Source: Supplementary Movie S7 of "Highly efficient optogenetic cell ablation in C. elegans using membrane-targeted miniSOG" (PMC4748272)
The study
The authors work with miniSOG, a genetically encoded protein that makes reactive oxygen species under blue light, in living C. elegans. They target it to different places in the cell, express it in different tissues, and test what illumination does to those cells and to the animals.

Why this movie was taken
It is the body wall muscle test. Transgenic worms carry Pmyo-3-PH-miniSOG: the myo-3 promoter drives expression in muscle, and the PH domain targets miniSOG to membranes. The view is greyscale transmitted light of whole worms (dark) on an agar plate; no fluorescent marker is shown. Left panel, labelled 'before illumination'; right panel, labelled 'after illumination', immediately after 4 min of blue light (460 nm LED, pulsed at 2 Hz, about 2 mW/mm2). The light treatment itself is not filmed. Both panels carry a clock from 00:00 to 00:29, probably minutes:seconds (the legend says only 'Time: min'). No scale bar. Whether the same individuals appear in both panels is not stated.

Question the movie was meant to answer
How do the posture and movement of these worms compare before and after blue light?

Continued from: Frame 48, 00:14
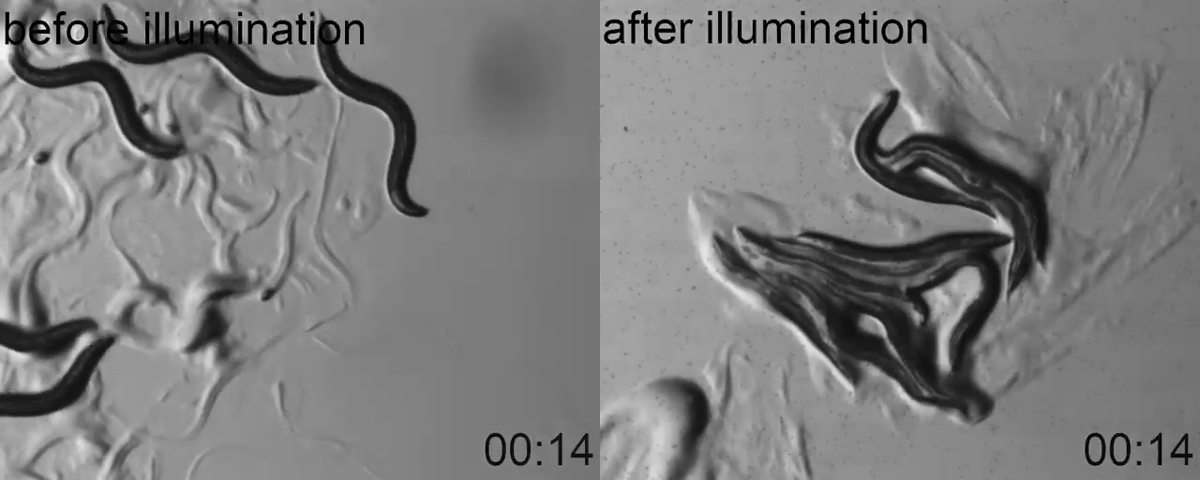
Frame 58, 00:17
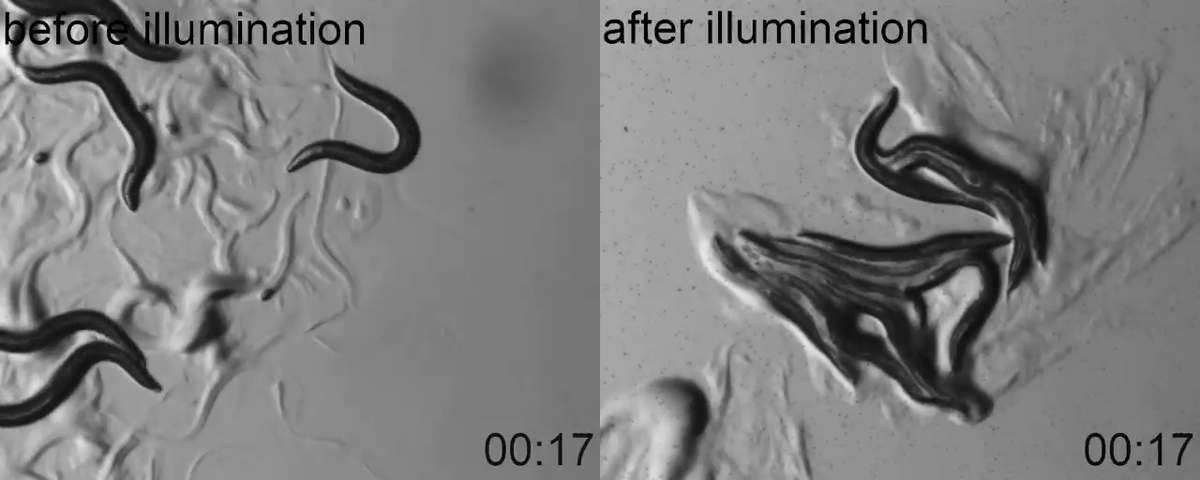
Before light, miniSOG-expressing body wall muscle switches wave direction in four worms almost together, around 00:15. The worm on clear agar pushes its head outward, then slides back along its path as its head retracts. Within about a second its head curls to the opposite side in a deep hook and drives forward, now aimed back at the grooves: a reversal followed by a steep turn. The fourth worm makes the opposite switch: its long withdrawal stops, and its blunt head pushes out again over the grooves, bending to one side as its body follows.

The overlapping pair first withdraws along its grooves. Both slender ends then re-emerge, pass their earlier positions and bend together off the old path to lie side by side. The lower one's fine, hooked tip suggests tails leading in backward crawling. A shared vibration could explain the near-coincidence, since taps evoke reversals (PMC3750945), but one worm went from backward to forward and another over the grooves kept sliding, so chance or uneven sensitivity remains possible.

After light, no worm reverses, turns or crawls. One tip at the lower clump's edge flexes sideways and the short inner end stretches out, so motor commands, if they come, yield only small bends at the ends.

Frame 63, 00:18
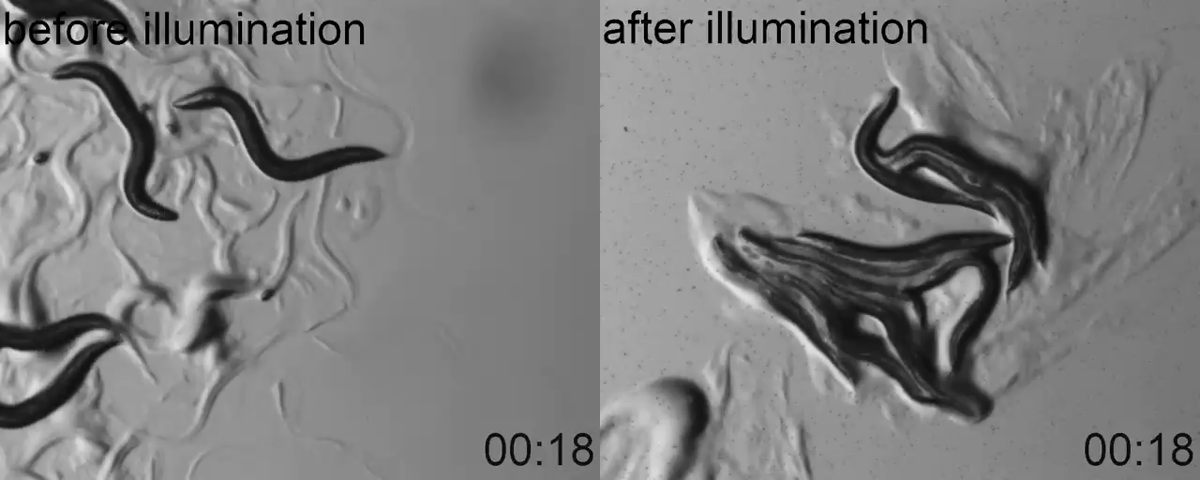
Before light, the miniSOG-expressing body wall muscle carries one worm through the whole steep turn that followed its reversal. The worm that had hooked back from clear agar now crawls over the grooves by about half a body length. Its head sweeps through one new bend, then its tip turns the opposite way to start another. The deep hook stays almost fixed on the agar as the rest of the body, including the tail, passes through it, leaving a thin curved groove. So a bend made at the front reaches the tail with little slip, which requires muscle along the whole length to be excitable and contractile. If the clock is in seconds, this is brisk crawling, perhaps a burst after the reversal.

The neighbouring worm also advances, bending its leading end outward. The overlapping pair withdraws again along its track, so its backward bout was probably brief and forward drive has resumed.

After light, no worm passes a bend along its body. The tip at the lower clump's margin tucks back in, and two blunt ends at its other edge shift slightly. Bends still start at a few ends but stop there, as if muscle farther back no longer takes them up.

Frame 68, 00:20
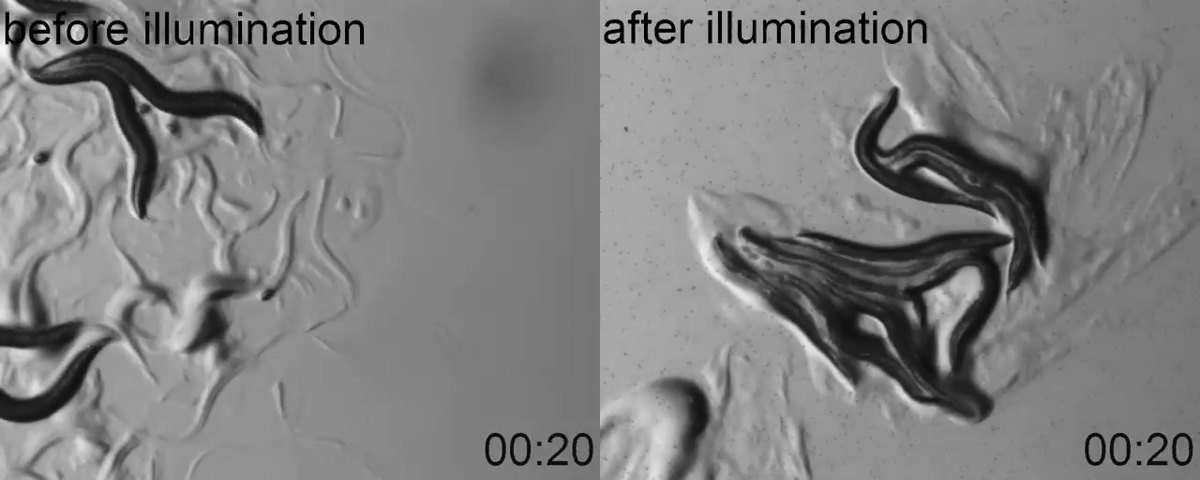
Before light, miniSOG-expressing body wall muscle carries the worm that had turned back from clear agar about half a body length farther over the grooves. Its head sweeps outward, then meets and crosses its neighbour's far end, while its tail follows the bends laid down in front. The worm shows no reversal at contact. *C. elegans* is known to reverse to head touch, but gentle brushing against a neighbour may be too weak, or forward drive may outweigh it.

The crossed neighbour advances little. Its free end extends slightly, then swings to the opposite side and draws back a little after contact. Steering or a small backward slip could explain this; a touch response is possible, though posterior touch usually promotes forward movement. In the overlapping pair, the upper worm withdraws slightly while the lower one's tip barely moves, so the two are not tightly coupled.

After light, no worm crawls or slides, and tips change only slightly in this interval. That is consistent with loss of effective muscle output along the body.

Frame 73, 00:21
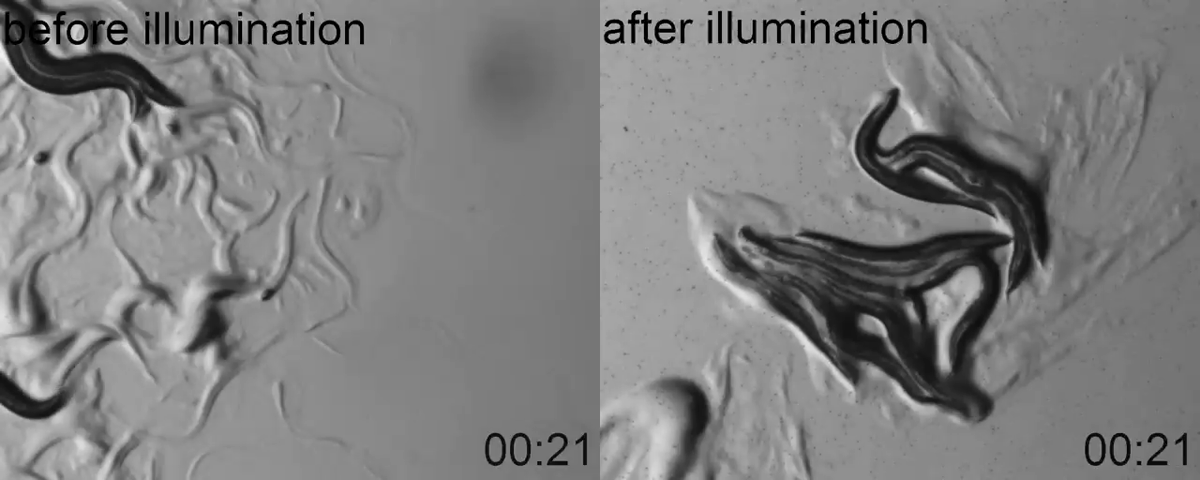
Before light, the miniSOG-expressing body wall muscle drives all four visible worms along their tracks at once. The worm that turned back from clear agar slides by roughly a third of its body length: its trailing end draws in along its curved groove while its front leaves the view. Its main curve keeps much the same shape as the body passes through, as expected of a propagating wave.

The crossed neighbour's free end flexes sideways at its tip, then withdraws steadily until it is almost hidden under the other worm. The slight drawing back I noted earlier was therefore the start of sustained travel, not just steering or slip. That end led the worm's advance over the previous few seconds and is most likely its head, so this is a reversal, perhaps touch-evoked although the contact was near the tail. The overlapping pair also withdraws, the upper worm leaving first and the lower one vacating its groove, so neither stays locked to its partner.

After light, every body holds its posture. The tip at the lower clump's margin bends out again and a blunt end at its edge swings a little, so repeated flexing at ends continues without any travelling wave.

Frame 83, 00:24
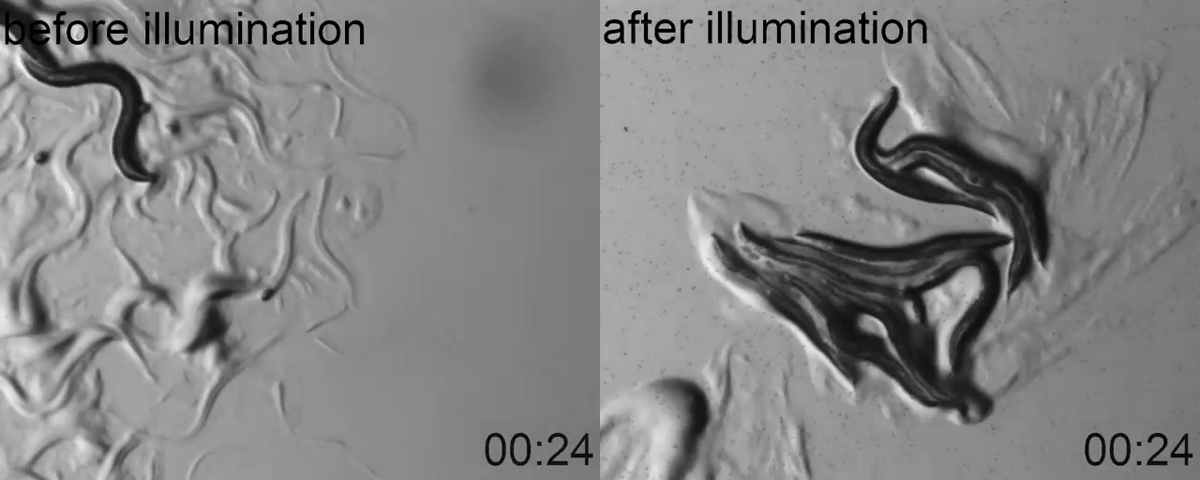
Before light, miniSOG-expressing body wall muscle appears to take a worm from withdrawal back into advance. Beside the crossing where the neighbour's end had almost disappeared, a slender end emerges. It first hooks sharply to one side, then pushes steadily over the grooves, and finally curls its tip the opposite way. New bends of alternating sign starting at this end suggest a head leading forward crawling, with the first bend kept nearly in place as the body follows. If this is the same neighbour, its reversal has now been ended by motor circuits restoring forward drive, but the overlap hides its identity. A dark speck remains where I saw the nearly hidden end, so part of that feature was debris.

The worm remaining from the overlapping pair slides out of view. After light, no worm crawls. One blunt end at the lower clump's edge flips from one side to the other, and the margin tip stays sharply bent, so local contraction persists at ends while body movement does not.

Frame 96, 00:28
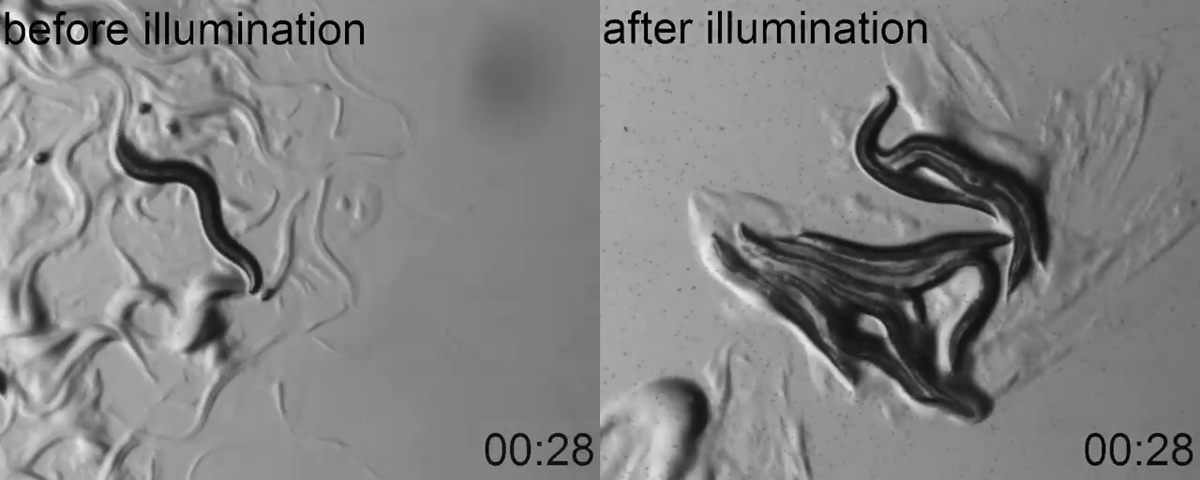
Before light, miniSOG-expressing body wall muscle carries one whole forward wave from head to tail. The worm that emerged from the crossing now shows its full length, and its thin, trailing taper confirms that the slender leading end was the head. It advances by roughly two-thirds of a body length, faster at first and then more slowly. Its head swings outward, turns back, then swings outward and back again, each time starting a bend of opposite sign. The bend beside the dark speck stays almost fixed on the agar until the tail leaves it, exposing a fresh groove. The slowing probably reflects weaker motor drive, although the heavily grooved agar ahead could add resistance. Steering continues as it slows, consistent with the head muscles' finer control.

After light, no worm slides, but the hooked worm's tip bends over to the other side for a second time and then holds, and the margin tip of the lower clump straightens. The same tip repeating a bend after more than ten seconds points to living, intermittently driven muscle, probably in the head. The bodies stay fixed, so paralysis is strong but not complete, and body muscle may be limp or contracted.

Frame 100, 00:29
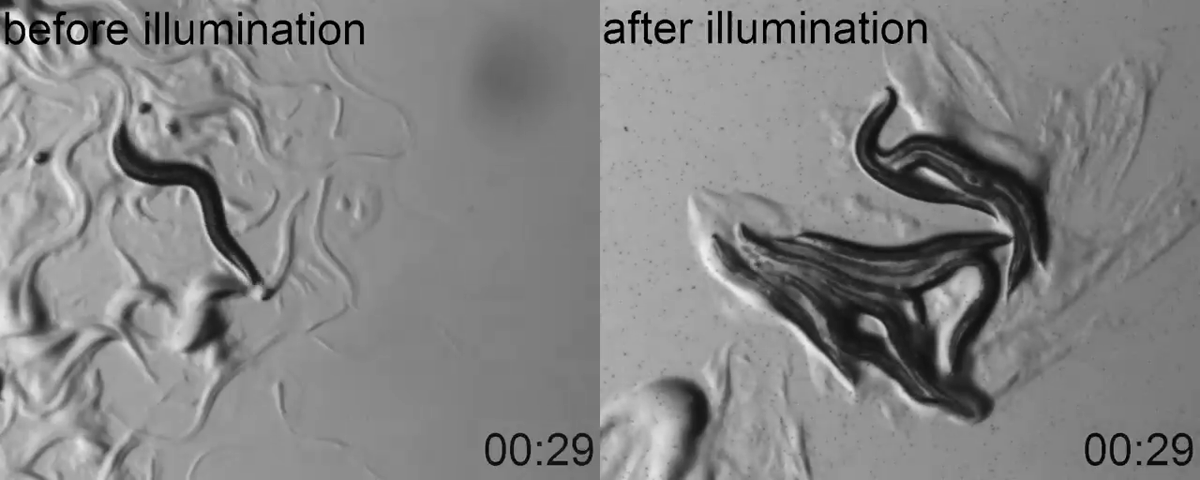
Before light, the miniSOG-expressing body wall muscle ends the forward run with what looks like the start of a reversal. The worm first straightens its head and pushes its tip up to a small dark speck, then draws it back, leaving a small gap, while its rear slides back into the groove it had just left. Because both ends shift the same way along the track, this is a short backward slide rather than head bending alone. Nose touch is known to trigger reversals through sensory neurons and backward command interneurons, so contact with the speck is a plausible cause, though a spontaneous switch is also possible.

After light, nothing clearly moves in this last second; the hooked tip stays bent over. The movie therefore shows crawling, steering and reversal before illumination, and afterward worms whose bodies never crawl or pass a bend while several tips still flex. Those flexing animals are alive. Oxidative damage at muscle membranes is the likely cause of the paralysis, but light-only controls, muscle tone, later survival and recovery are not shown here.

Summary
C. elegans crawls when motor neurons make body wall muscle contract alternately on opposite sides of the body. The bends travel along the body and push against the agar. Before light, muscle carrying membrane-targeted miniSOG did this well. Worms slid through their own bends with little slip (00:03–00:08), steered with their heads, and crawled along or apart from neighbours (00:09–00:14). Around 00:15 four worms switched direction almost together; one of them reversed, hooked steeply and crawled back over the grooves (to 00:20). Another passed a wave from head to tail by 00:28, then slid briefly backward at 00:29.

After light, the worms lay in two clumps, straight or hooked, and none crawled, reversed or passed a bend along its body from 00:00 to 00:29; about 88% of the area they covered was unchanged at the end. They were not completely still. At least six tips flexed by a fraction of a body width: the hooked worm's tip bent over at about 00:06, returned by about 00:11 and bent again from about 00:24, a short end inside the lower clump swung back quickly at 00:13–00:14, and others curled and straightened. Fine tapered ends, probably tails, stayed still. The likely cause of the paralysis is oxidative damage to muscle membranes, which the movie does not show directly.

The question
The movie answers the descriptive question clearly. Before light, the worms hold changing, sinuous postures and crawl, steer and reverse. After light, body posture is fixed and locomotion is lost, but small bends at the ends remain, so several animals are alive and the paralysis is not total.

It answers why only partly. The result fits miniSOG damage to muscle, but this movie has no light-only, non-transgenic or miniSOG-without-light control. In another movie of the study, worms with untargeted miniSOG in the skin still crawl in the after-light panel, which argues against light alone, though tissue and targeting differ and the light dose is not stated. Strong blue light can itself harm worms (PMC4954975). The view also moves between areas before light, and the individuals may differ. Limp or contracted body muscle, later survival and recovery remain unresolved.

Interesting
1. Tip bending survives when body waves are lost. If these tips are heads, head muscle or its nerve supply may be less affected, or a head may simply need less force than a body pressed into agar. Head movement can be separated from body movement in other work: unc-3 mutants make few body movements but normal head movements (PMC3614513). Confidence is high that tips move, moderate that they are heads. High-magnification filming of head bending and pharyngeal pumping, with miniSOG level measured in head and body muscle, would test this.

2. Paralysed worms keep hooks and bends. This could mean sustained contraction, or limp bodies held by agar, a water film and neighbours. The held shapes are clear; the cause is uncertain. Measuring body length before and after light in isolated worms, with muscle calcium imaging, would separate these, as would testing whether levamisole still makes the muscle contract.

3. Before light, four worms changed direction within about a second of 00:15. A knock to the plate is possible, since taps evoke reversals (PMC3750945), but one worm went from backward to forward and another kept sliding. Confidence is low, from one episode. Recording vibration alongside many worms, with touch-defective mutants, would test it.

